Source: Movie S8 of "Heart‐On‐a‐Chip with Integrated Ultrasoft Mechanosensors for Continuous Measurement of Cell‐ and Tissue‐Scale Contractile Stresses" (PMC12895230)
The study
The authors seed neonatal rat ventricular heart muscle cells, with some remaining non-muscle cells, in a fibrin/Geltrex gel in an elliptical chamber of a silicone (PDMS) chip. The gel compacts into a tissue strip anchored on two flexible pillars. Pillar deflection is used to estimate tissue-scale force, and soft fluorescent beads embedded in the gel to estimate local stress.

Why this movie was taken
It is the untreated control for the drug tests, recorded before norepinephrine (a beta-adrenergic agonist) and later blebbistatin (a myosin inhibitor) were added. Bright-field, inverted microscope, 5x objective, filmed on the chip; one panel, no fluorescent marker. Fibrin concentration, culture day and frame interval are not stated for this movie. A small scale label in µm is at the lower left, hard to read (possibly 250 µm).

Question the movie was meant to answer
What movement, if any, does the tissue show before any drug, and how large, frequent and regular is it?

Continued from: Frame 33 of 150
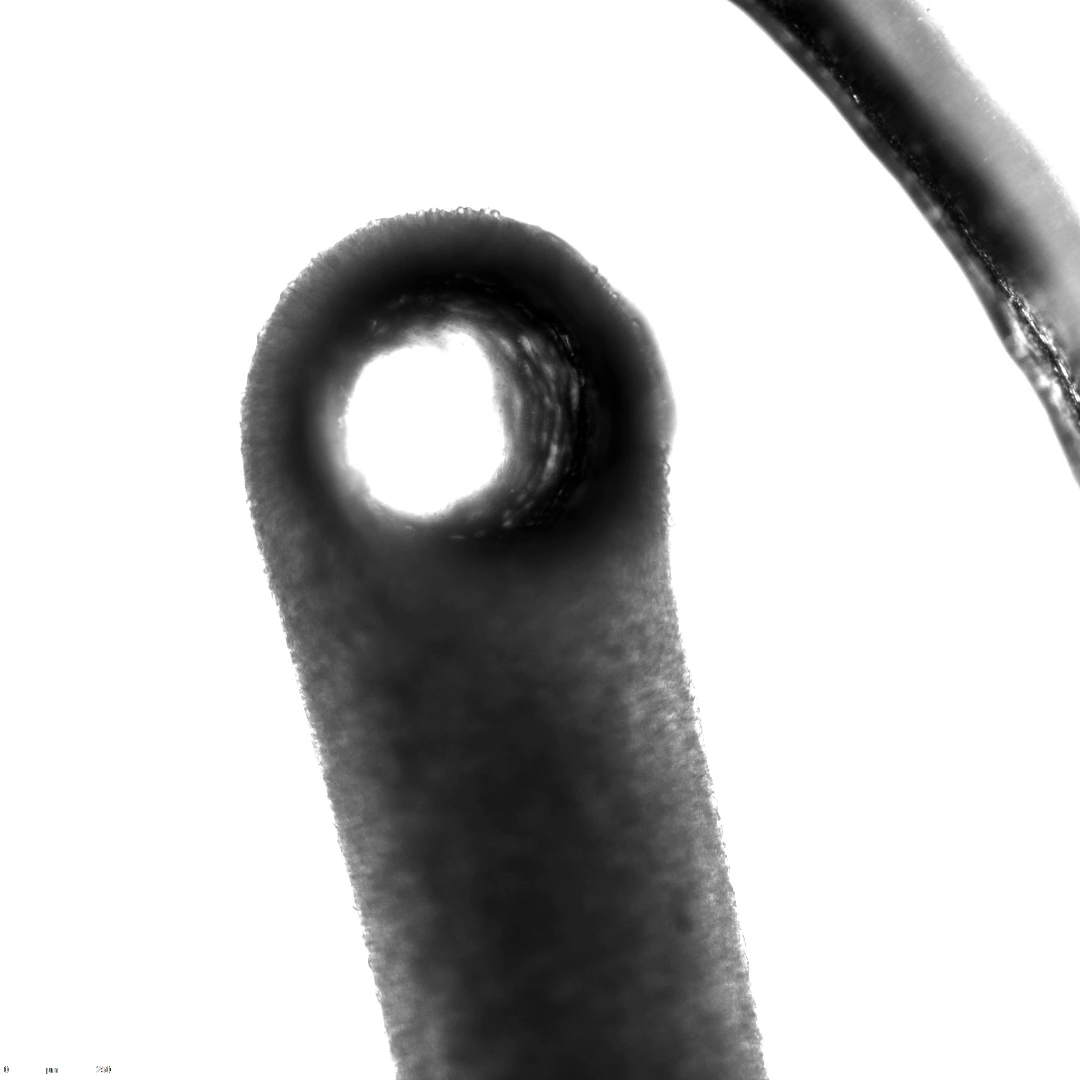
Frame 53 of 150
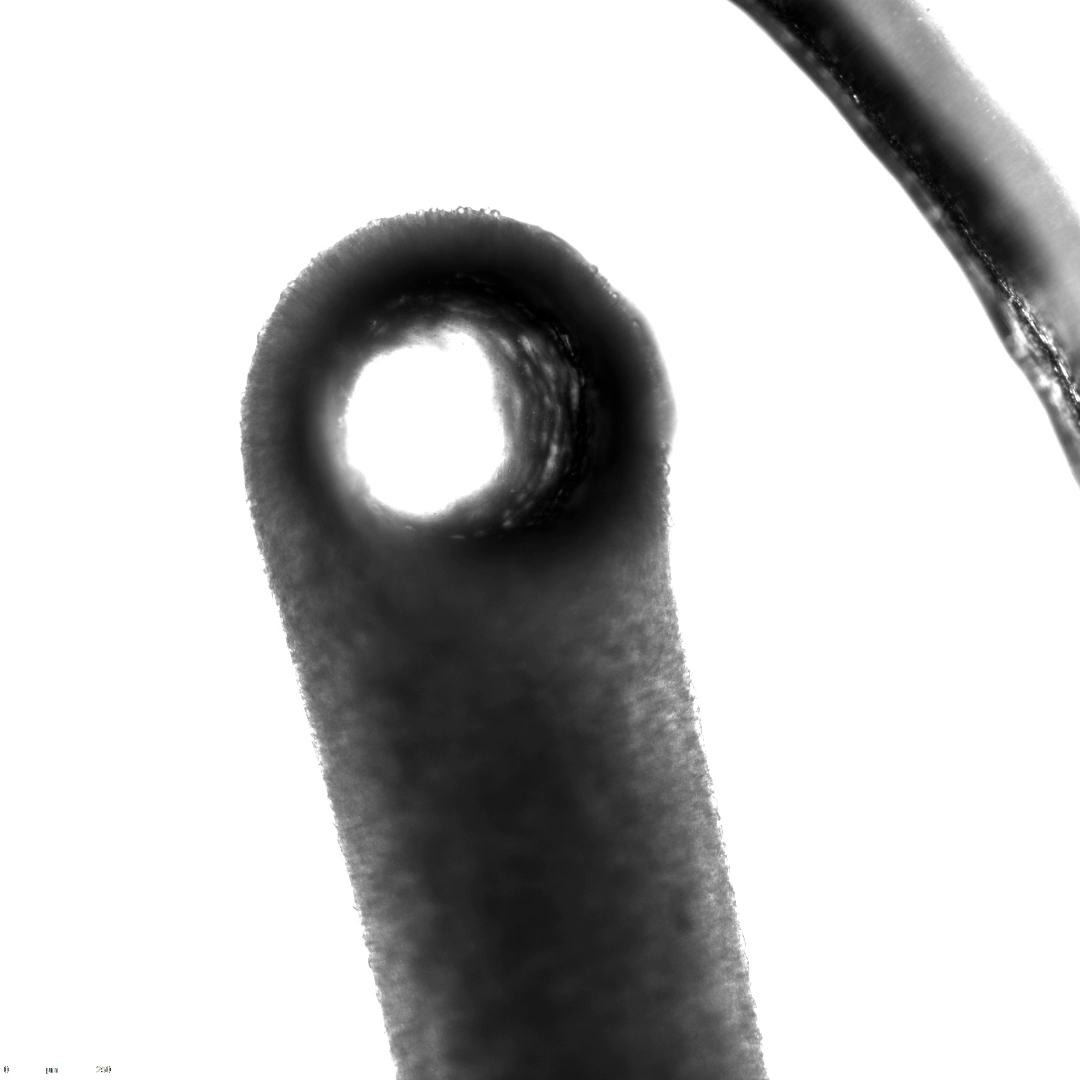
The strip stays at rest through this interval. The pillar opening, the tissue loop around it and the strip edges hold almost the same position throughout, so the cardiomyocytes produce no detectable pull on the anchor. The last few percent of the excursion fades outward over roughly the first ten frames, again a slow, tiny tail that fits viscous recovery of the fibrin matrix or a few cells relaxing late. Resting tension, probably carried by matrix and non-muscle cells, is steady enough that the pillar returns to one baseline, which makes twitch size comparable between beats.

The pause is already about as long as the one before the second beat. Refractoriness has probably long passed and sarcoplasmic reticulum calcium been restored, so the tissue is likely waiting for a trigger, with spontaneously active cells drifting toward threshold. If the roughly 25-frame interval repeats, a third pull is due about now. It has not visibly started, but a few frames of delay would not yet indicate irregularity.

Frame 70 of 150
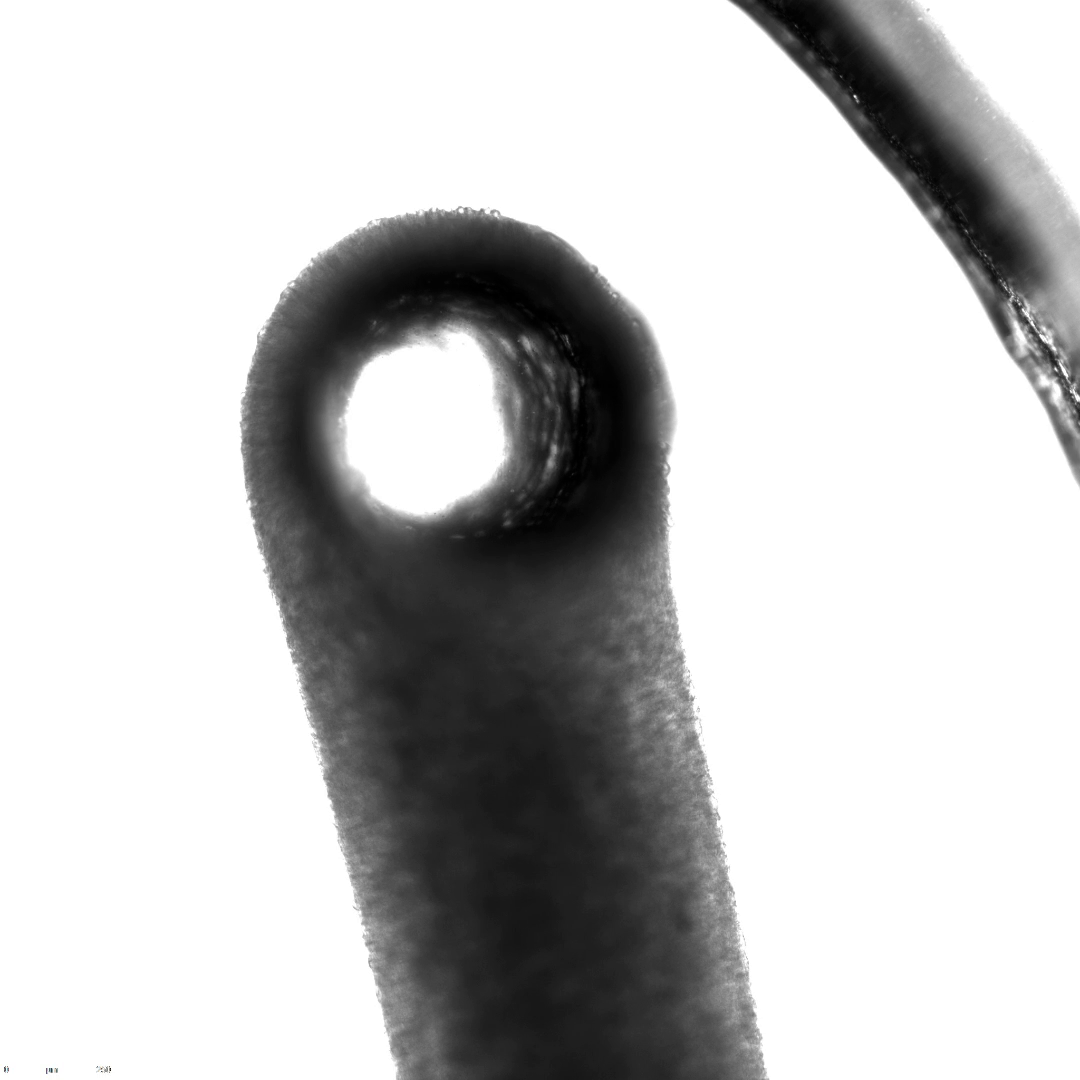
The strip stays at rest and the third beat is overdue. The pillar opening, the tissue loop and the strip edges hold their baseline position throughout, with no detectable pull on the anchor. At least 42 frames have now passed since the second onset, against about 25 between the first two. A twitch like the earlier ones, lasting four or five frames, should not have been missed, though a briefer or very local one could have been. The untreated rhythm is therefore irregular, and the earlier expectation of a beat near frame 53 did not hold. This also argues against steady pacing that captures the tissue at that interval.

Recovery alone probably does not explain the delay, since a shorter pause was enough before. More likely, the few spontaneously active cells reach threshold at variable times, or fire without exciting enough coupled neighbours; bright-field cannot separate these. The unchanged baseline shows that resting tension is maintained.

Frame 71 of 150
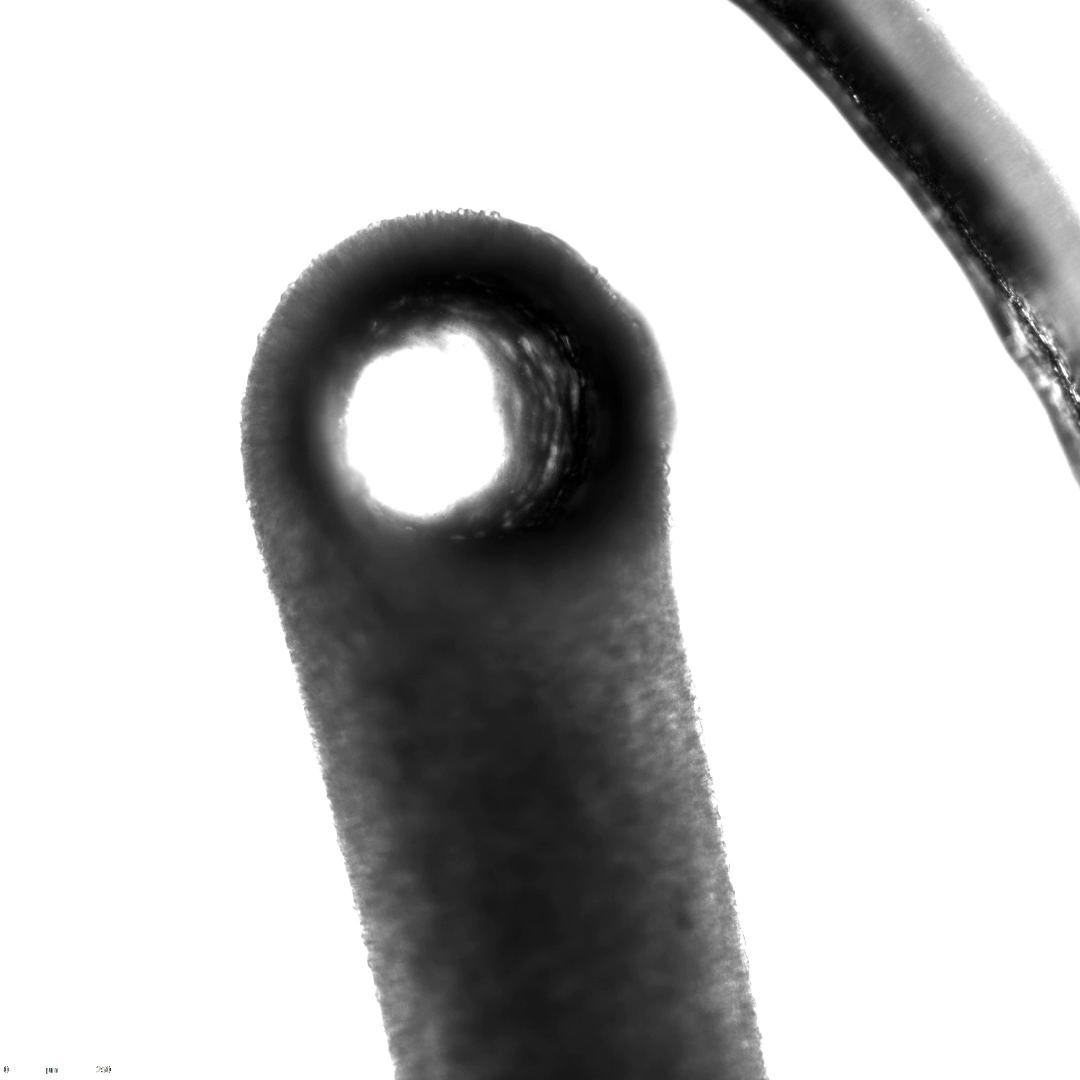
The third beat is starting. Between these consecutive frames, the pillar opening moves about 0.7% of its width toward the strip's out-of-view end, and the outer edge of the loop slightly more. The visible far part of the strip meanwhile slides the other way, toward the pillar, and the strip widens slightly. The two parts converge, so the muscle near this pillar is already shortening before the rest has pulled hard, in the same order as at the second onset.

This is probably the foot of the twitch, when calcium is just beginning to free actin for myosin and slack in the cells and matrix is taken up before the pillar bends far. The repeated order suggests that the trigger again arises near this end or reaches it first, though local stiffness could contribute.

This onset comes about 45 frames after the second, against about 25 before, so the untreated rhythm is irregular.

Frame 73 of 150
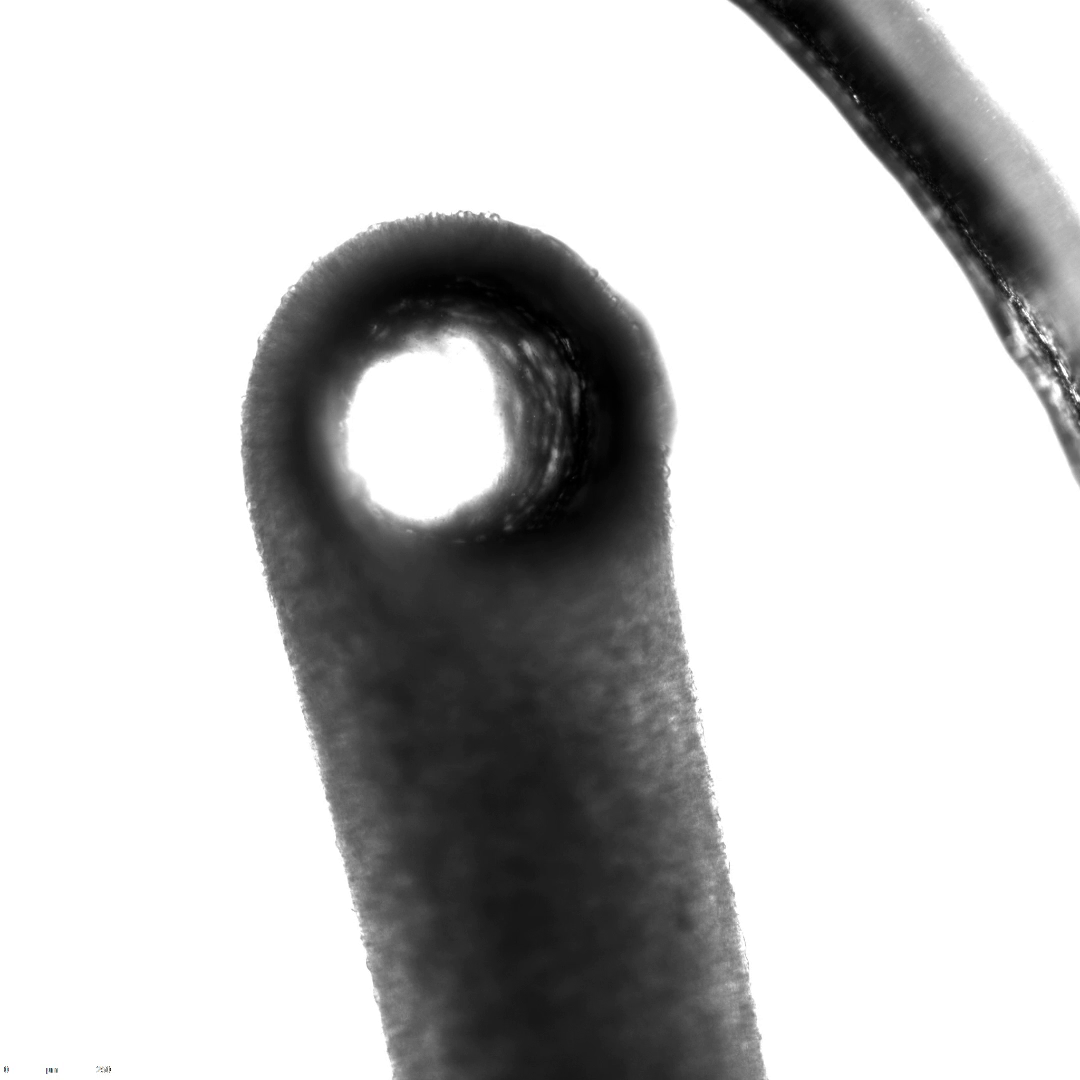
The third beat rises to nearly full size. Over these two frames the cardiomyocytes draw the pillar opening a further 2.6% of its width toward the strip's out-of-view end, to about 3.3% in all, while the outer edge of the loop follows less and the chamber wall stays still. The visible far part of the strip, which had been sliding toward the pillar, now reverses and moves with it. The out-of-view muscle has probably joined in and is pulling the other way, so the contraction now involves the whole strip. The displacement is already about the size of the earlier beats, although the peak may not have been reached.

A single skipped beat from a steady 25-frame pacemaker would have put this onset nearer 50 frames than 45, so variable firing of the spontaneously active cells fits somewhat better, although three onsets cannot decide this. The similar coordinated pull suggests that excitation, once triggered, still spreads through the coupled cells.

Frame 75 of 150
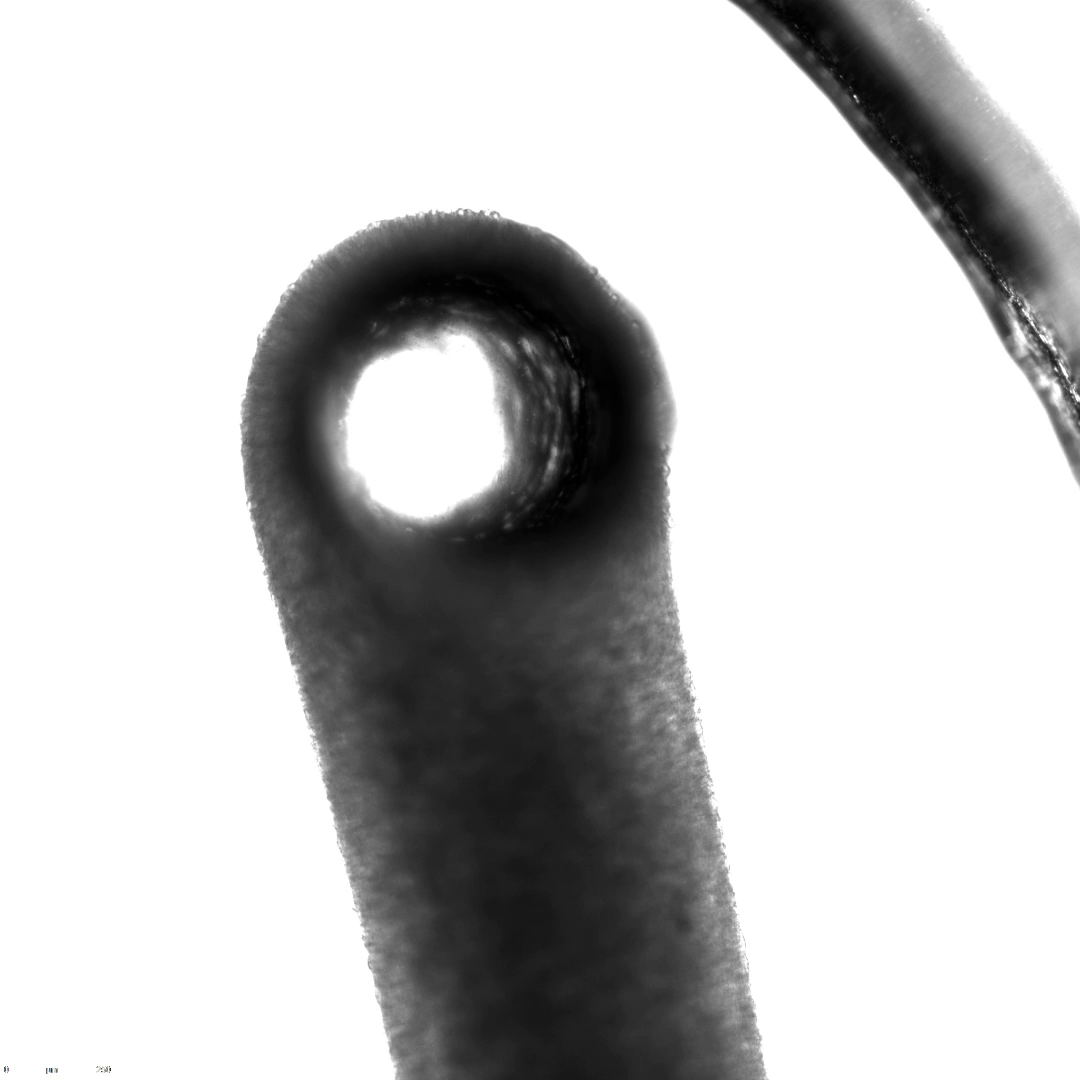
The strip has passed the peak of its third beat and is starting to relax. The cardiomyocytes pull the pillar very slightly further for one frame, to about 3.5% of the opening's width. By the current frame the opening has moved back outward by nearly 2%, while the outer loop follows less and the chamber wall stays still. The far part of the visible strip has hardly given way yet, so this end again relaxes first. The peak matches the earlier beats within a few percent, though coarse sampling could miss the true maximum.

In rat ventricle, a longer rest often strengthens the next beat because the sarcoplasmic reticulum gains calcium or releases more of it. No such boost is visible after this longer pause; the stores were probably already replenished, or the effect is too small to resolve. The rise and release resemble earlier beats, so timing between beats varies more than the twitch itself.

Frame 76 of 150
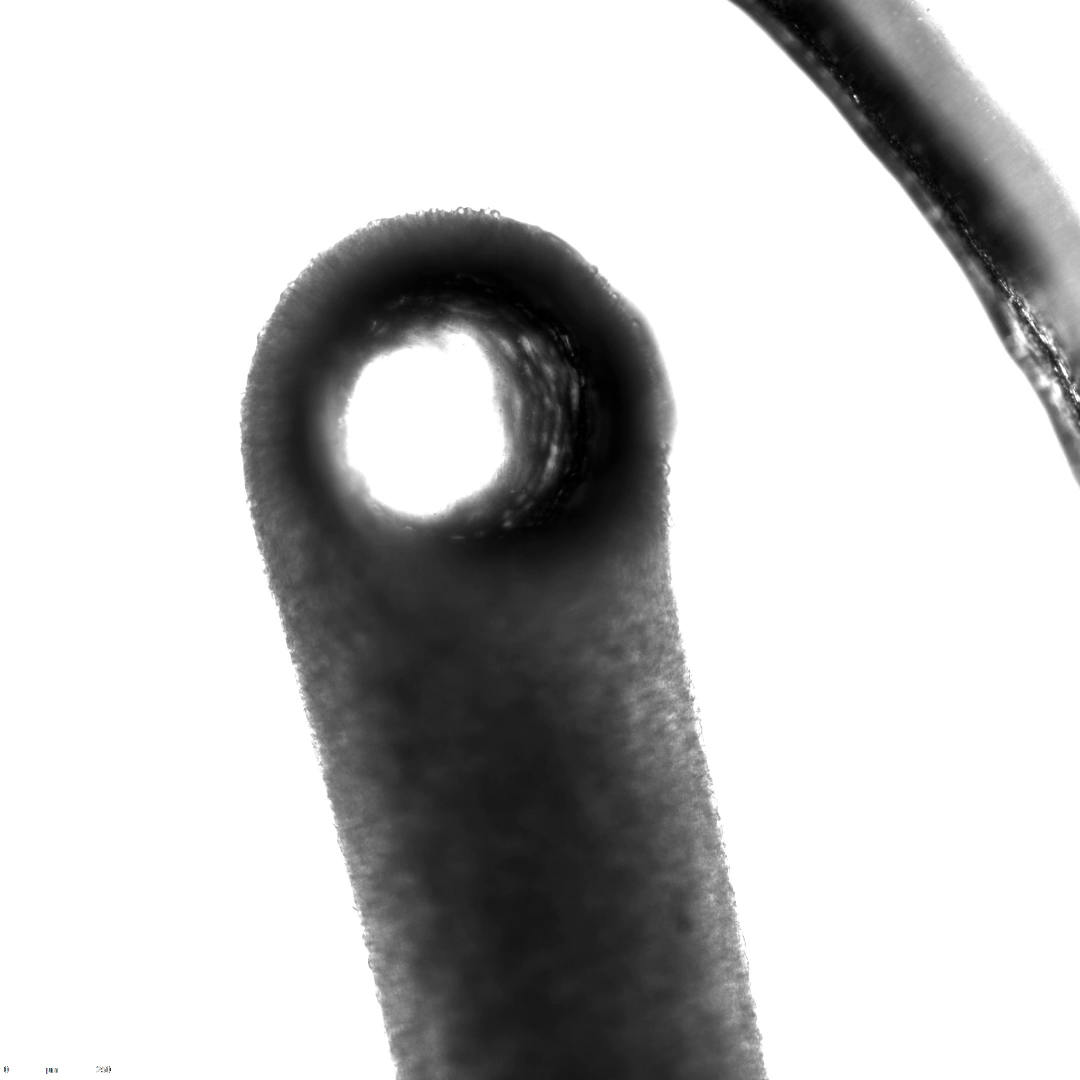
The strip is still relaxing from its third beat, and the return slows a little. The pillar opening moves outward by about 1.3% of its width, away from the strip's out-of-view end, after nearly 2% in the preceding frame. The outer loop moves back as well, by somewhat less, the far part of the strip now gives way too, and the chamber wall stays still. Almost nine-tenths of the active pull has gone about five frames after the first movement, so this beat lasts about as long as the earlier two.

The cardiomyocytes are probably clearing the last of the released calcium, so few myosin heads still hold actin and the pillar is close to its resting position. The smaller step could reflect a few cells relaxing late, viscous recovery of the fibrin matrix, or simply less force left in the nearly straight pillar; these cannot be separated at this sampling. One or two more still frames would show whether recoil is complete.

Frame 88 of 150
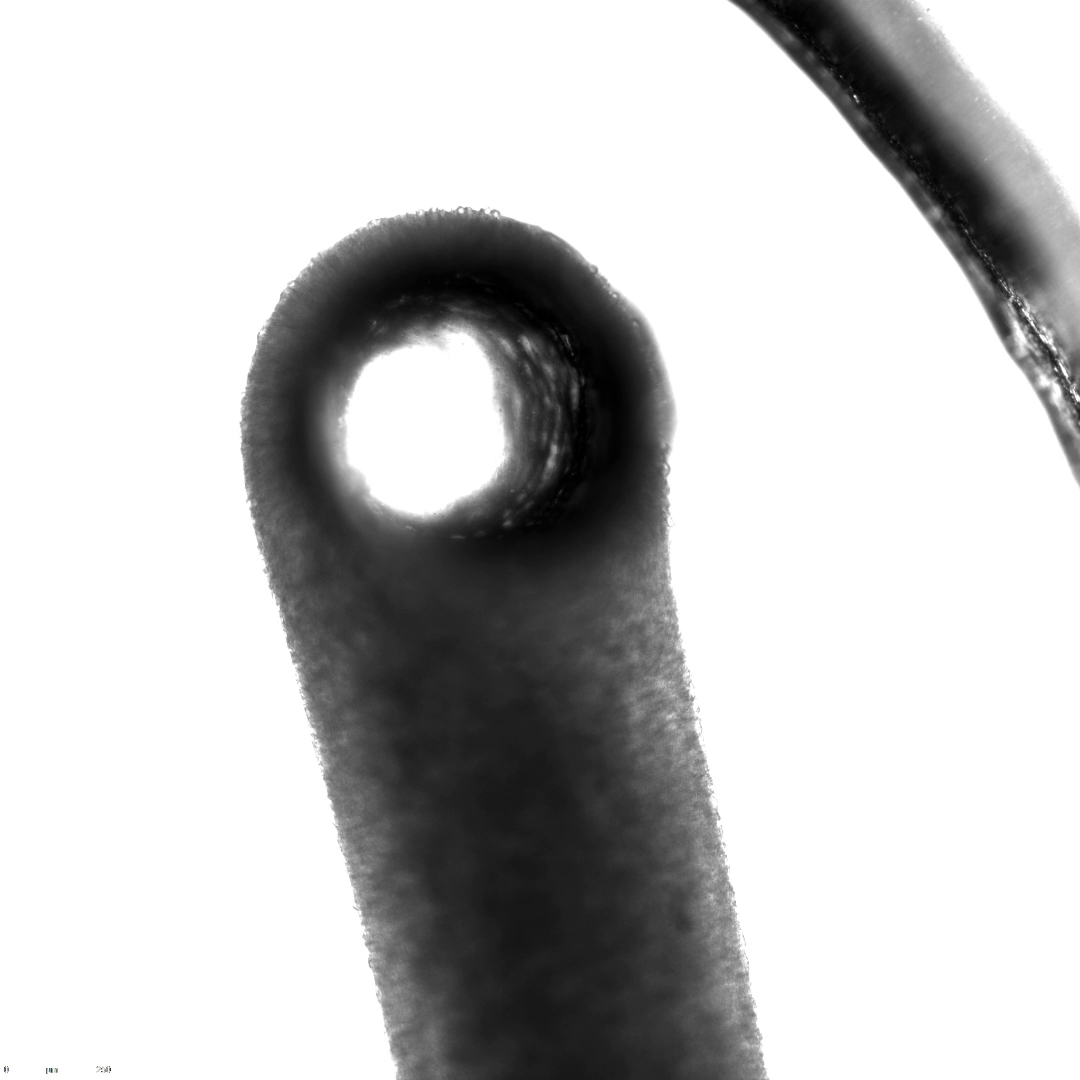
The strip is at rest after its third beat. The pillar opening and the loop give up the last tenth or so of the excursion within two frames, then hold one position apart from a faint outward creep, about 2 to 3% of the peak, that fades over the following ten frames. The same small tail followed both earlier beats, so it is probably a passive property such as viscous recovery of the matrix, or the slowest few cells, rather than a change in this beat.

The cardiomyocytes produce no detectable second pull in the dozen frames after the twitch. In heart muscle, calcium overload can trigger extra beats soon after a normal one; none strong enough to move the pillar appears here, although small local calcium releases would go unseen in bright-field.

Only about 17 frames have passed since the third onset, less than the shorter earlier interval of about 25, so this quiet neither supports nor weakens the case for irregular firing.

